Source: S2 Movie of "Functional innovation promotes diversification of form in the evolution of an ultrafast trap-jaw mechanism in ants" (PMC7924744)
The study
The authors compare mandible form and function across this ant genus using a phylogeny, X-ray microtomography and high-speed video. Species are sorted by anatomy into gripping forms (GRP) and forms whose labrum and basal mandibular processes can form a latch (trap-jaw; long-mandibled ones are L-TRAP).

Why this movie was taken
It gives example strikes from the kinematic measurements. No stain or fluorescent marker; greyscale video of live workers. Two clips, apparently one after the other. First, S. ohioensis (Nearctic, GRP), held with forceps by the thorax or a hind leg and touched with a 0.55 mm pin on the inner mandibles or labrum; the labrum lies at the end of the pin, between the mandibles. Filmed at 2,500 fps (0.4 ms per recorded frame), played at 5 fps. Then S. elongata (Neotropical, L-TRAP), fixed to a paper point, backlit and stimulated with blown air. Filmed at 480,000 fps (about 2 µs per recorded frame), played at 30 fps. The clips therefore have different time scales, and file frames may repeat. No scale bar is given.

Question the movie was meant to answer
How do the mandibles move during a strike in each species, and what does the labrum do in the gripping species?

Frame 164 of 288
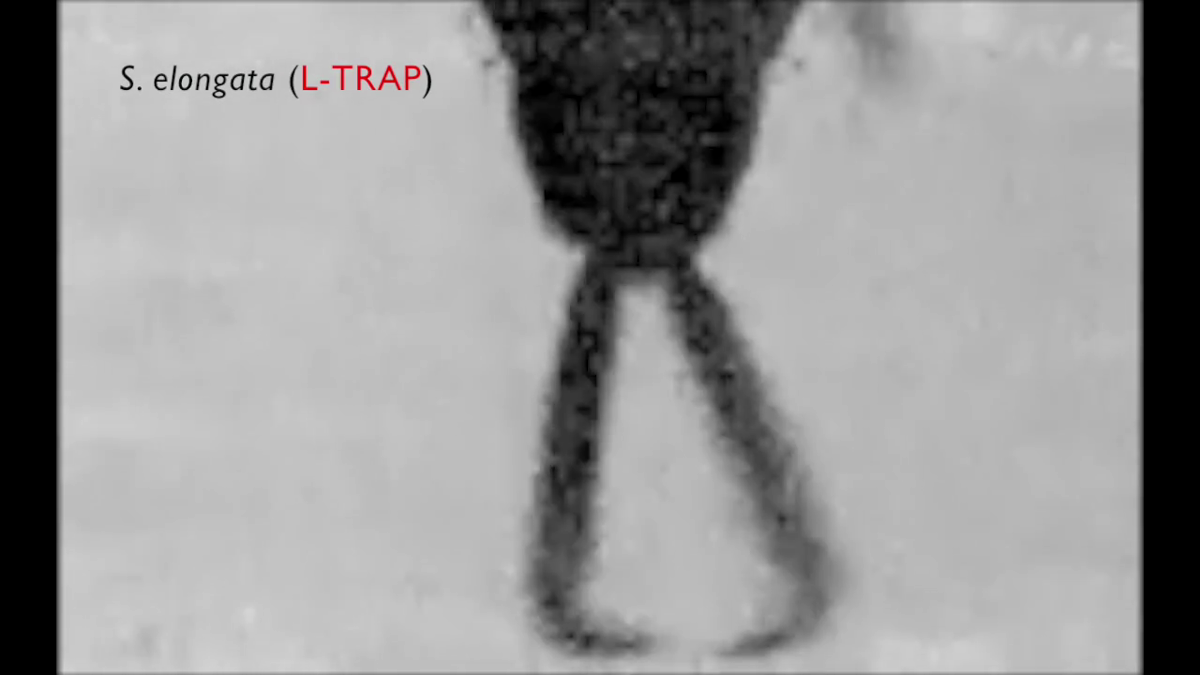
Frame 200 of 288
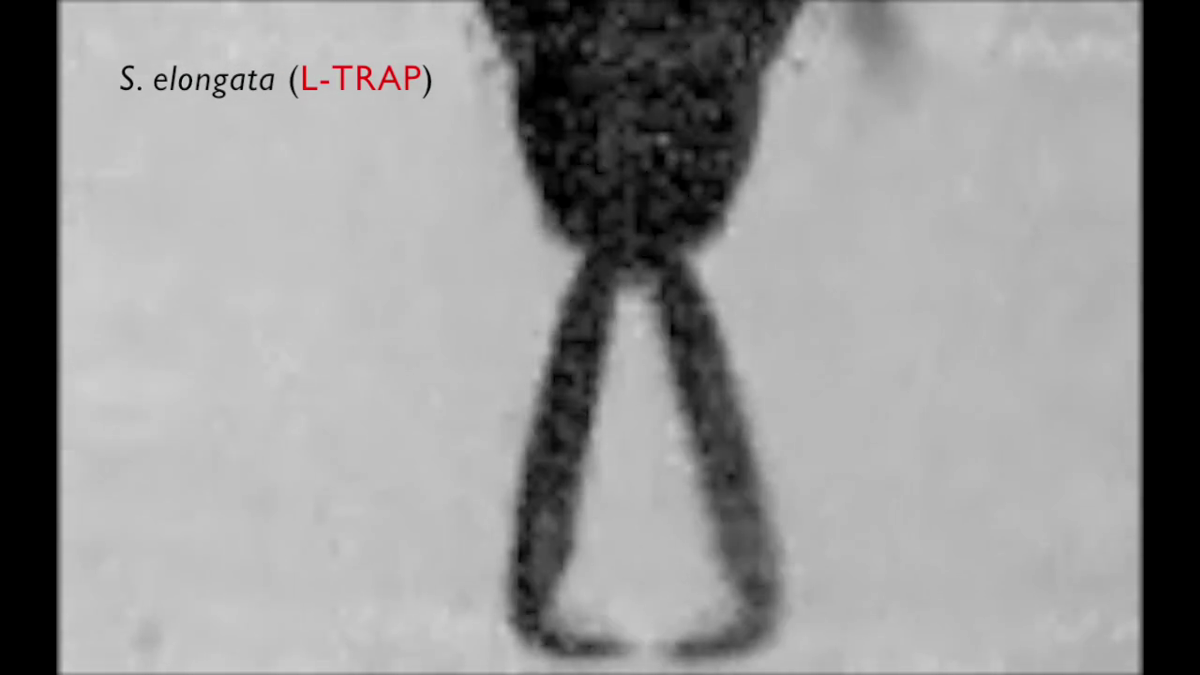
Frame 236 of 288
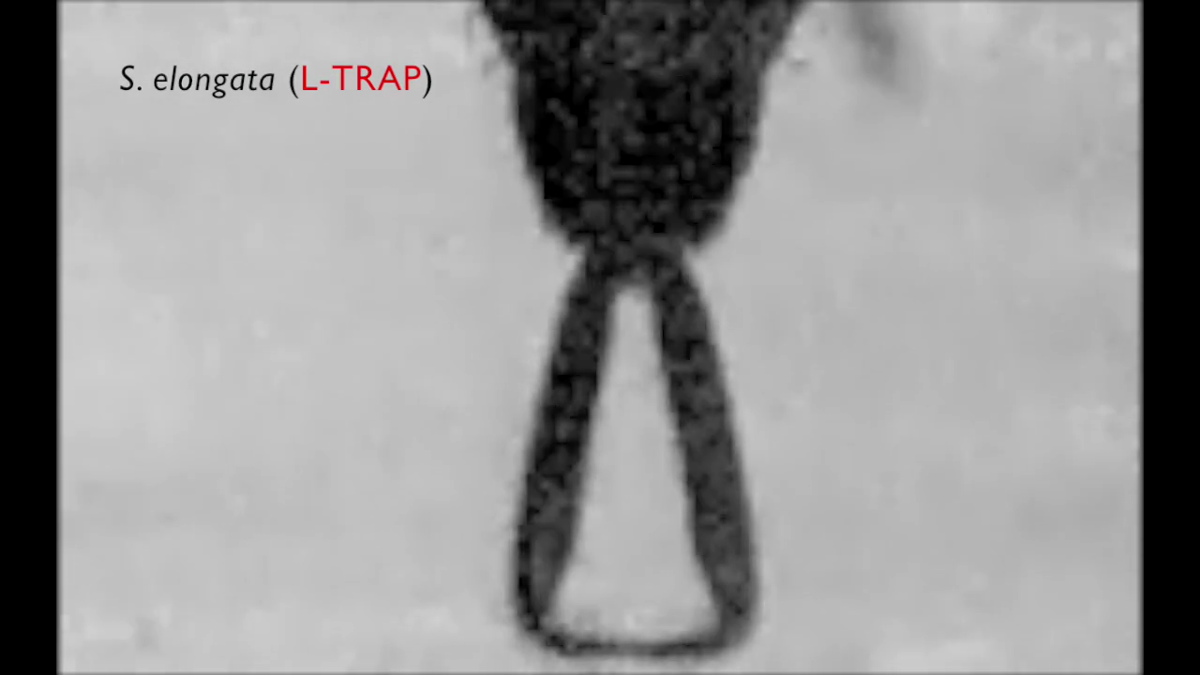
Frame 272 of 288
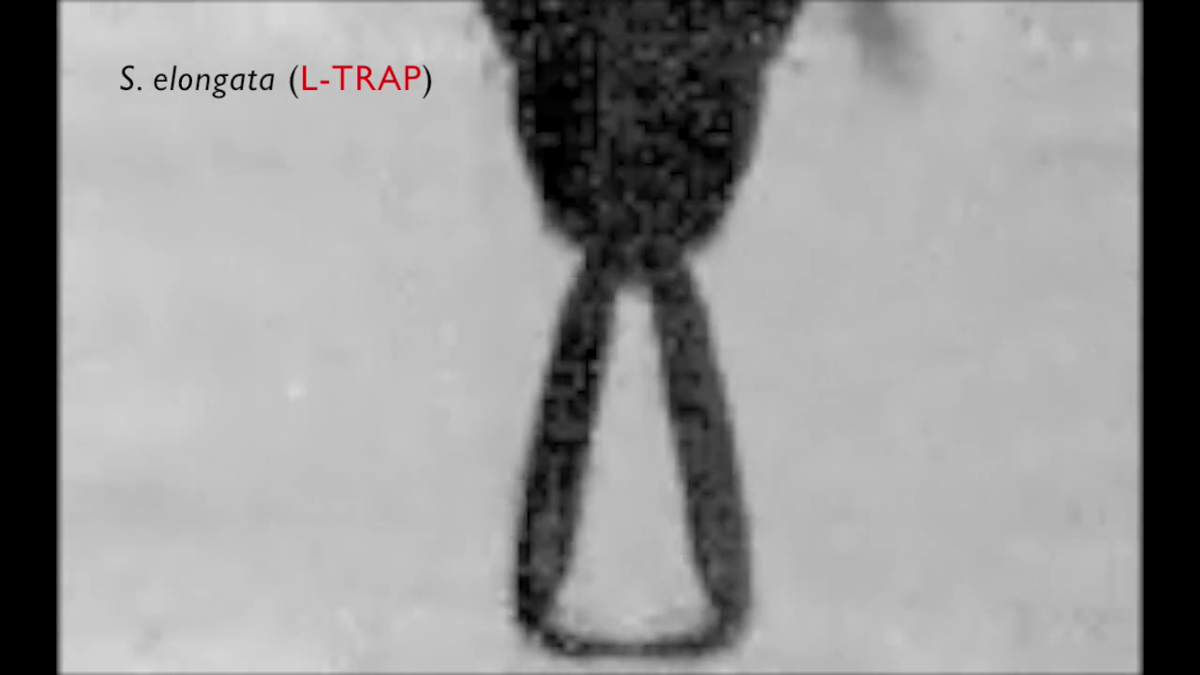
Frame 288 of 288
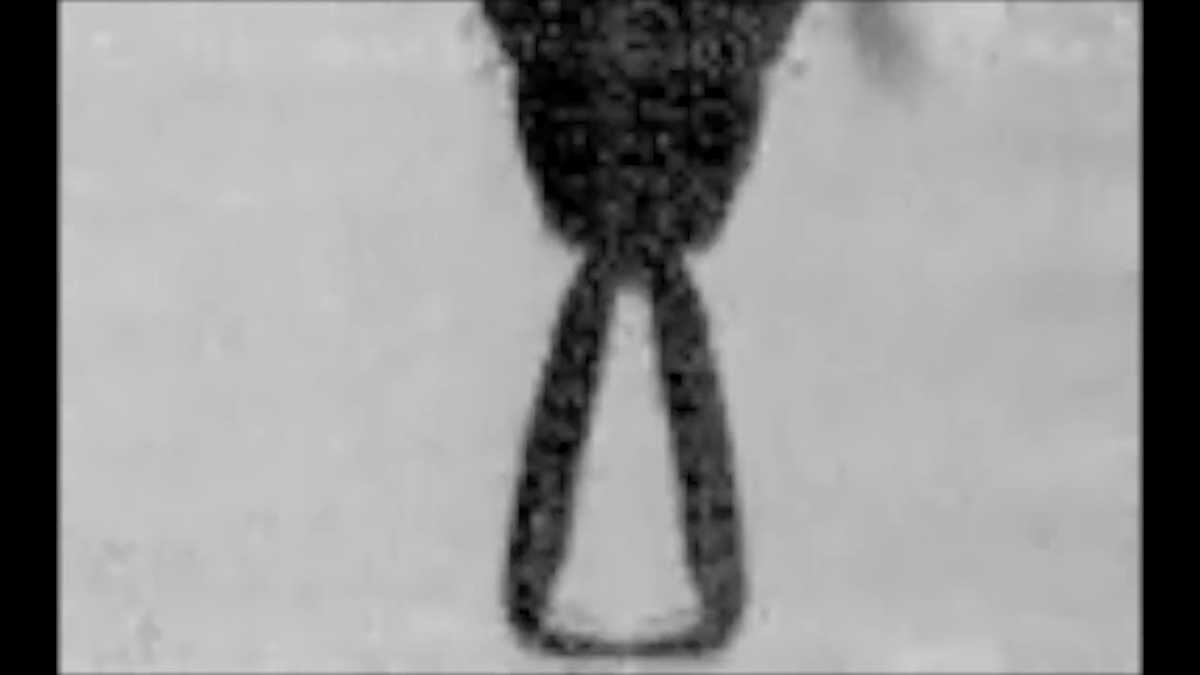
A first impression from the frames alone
Ringing slows as it shrinks, suggesting a stiffening spring or repeated impacts. Near-closed postures fall at roughly frames 162, 181, 205, 230 and the late 250s, so the cycle lengthens from about 40 µs to nearly 60 µs while the gape peaks fall from about 80° to 25°. A simple linear damped spring keeps a nearly constant period. A period that lengthens as amplitude falls suggests stiffness that rises with displacement, bouncing off a stop at large amplitude, or late tip friction. Cuticle or tendon that stiffens on stretch would also brake a missed strike. The cause is inferred.

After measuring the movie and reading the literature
Trap-jaw ringing slows mainly while tips overlap
In one filmed empty strike, an ant's trap-jaws bounced open and shut with each bounce lasting longer than the last; almost all the extra time fell while the jaw tips overlapped, which points to jaws meeting a stop near closure and away from a spring that stiffens as the jaws open.

This is one strike by one ant. The tests that would settle the cause (many strikes, torque curves, a side view of the tips) cannot be run here, and a hold-out test went against the models.

After an unobstructed strike the long mandibles of Strumigenys elongata reach closure, spring back to a gape of 78 degrees and ring through four shrinking cycles. The slowing is real. Gape minima at frames 162.1, 182.1, 204.7, 229.4 and 259.3 give cycles of 42, 47, 51 and about 62 microseconds; timing error is under a quarter of a frame except in the last. No frames repeat and the head is still.

Nearly all the extra time falls while the tips overlap. Overlap lasts 3, 7, 9 then 13 frames as the closures slow, while the tips stay apart 15, 15, 15 and 14 frames, almost whatever the threshold. Measured by angle about rest, 3 of 3 resolved outward swings last 15.5, 15.3 and 15.8 frames as their peaks fall from 78 to 35 degrees. Synthetic springs that harden by 30% would have shown 11.7, 13.4 and 14.3. This speaks against tissue that stiffens on outward stretch. But the constancy depends on measuring about rest: a reference 4 degrees lower gives 16.2, 16.6 and 19.0, and 4 higher gives 14.9, 14.1 and 12.7.

The best-supported reading is two roughly linear blades meeting a one-sided limit near closure. Such models reproduce the growing cycle over the whole record, where linear and hardening springs do not. Which limit is open. A separate stop for each blade fits best but needs very unequal stops; blade-on-blade contact suits the right blade's halt at frame 228. Fitted only to early frames, no model predicts later angles better than a constant, and there a smooth asymmetric spring beats contact.

So the repeated-impact half of the interpretation is favoured and the stiffening half is disfavoured, in this strike only. Overlap is seen, and at frame 182 the tips have crossed; contact, its site and energy loss are inferred. Tooth friction may add to the last cycle.

The source paper, the nearest I opened, measures closing only, and its Fig 4B stills end at first closure. Key older strike papers were not readable, and an oscillator against a stop is familiar mechanics, so the interest is modest.

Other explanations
1. STIFFENING ON OUTWARD STRETCH (cuticle or tendon). Against: predicts outward swings lengthening as they shrink; at the resting reference 3 of 3 do not, and the control shows a 30% hardening would be visible. Cubic fits soften, or go to zero when only hardening is allowed. For: at a reference 4 deg below rest the third swing is longer (19.0). ~10%.
2. SEPARATE STOP FOR EACH BLADE (hinge or labrum). For: best fit of all (RMS 1.87, AIC 339, one more parameter) and better hold-out (3.5 against 4.2 deg). Against: unlike stops (9.0 and -1.8 deg), the left blade passed its stop at first closure (0.6 deg), later minima too late (233, 262), right halt at 228 missed. ~25%, counted within the 75%.
3. TIP FRICTION OR TOOTH INTERLOCKING. For: overlap grows; right blade stops abruptly at 228. Against as sole cause: lengthening starts while closures are fast. Constant dry friction alone leaves a linear period unchanged (established). ~7% alone; may well add to the last cycle.
4. STIFFNESS FALLING WITH TIME (muscle relaxing). One exponential form fitted poorly (RMS 3.91). One strike cannot fully part time from amplitude. ~4%.
5. SMOOTH ASYMMETRIC SPRING. RMS 2.57, AIC 499, late minima wrong (250 for 259); but on early frames alone it beats contact (RMS 1.91 against 2.23). ~4%.
6. ARTEFACT. Repeats, drift and threshold excluded. <2%.

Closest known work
Nearest opened: PMC7924744, the same strikes measured up to closure; what is left as new is the timing of the ringing after it, in 1 strike.
PMC6304126, Mystrium snap-jaw (opened by keyword): mandible contact powers the strike; returned passages describe no ringing afterwards.
PMC7289866 termite snap and PMC8514421 trap-jaw spider (opened by keyword): no match for rebound, oscillat, bounce.
PMC4429970 Odontomachus jumps (opened by keyword): only a reference title matched.
PMC9434652 spring-latch model: no match for oscillat, nonlinear spring, stiffening. PMC8116322 Strumigenys mandible morphology: no match for rebound, oscillat, strike.
PMC1568930 could not be opened. Older trap-jaw strike papers were not readable and may describe rebound. A linear oscillator with a one-sided stop is textbook mechanics.

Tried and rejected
Repeated frames, head drift, threshold and blade section: none explains the lengthening. Linear, coupled, cubic, quadratic, speed-squared drag and decaying-stiffness models fit the whole record worse than a one-sided limit. Went against me: no model predicts held-out angles (RMS 3.5-6.1 against 2.5 for a constant angle); the smooth asymmetric spring beats contact on early frames; separate stops beat contact overall; outward constancy fails at references away from rest. Test for blade-on-blade contact by a preserved common swing was inconclusive: near 183 it reversed with the gape, near 206 it was at its own turning point. Blade bending not resolved. A check's hold-out part did not finish and was redone in a check.

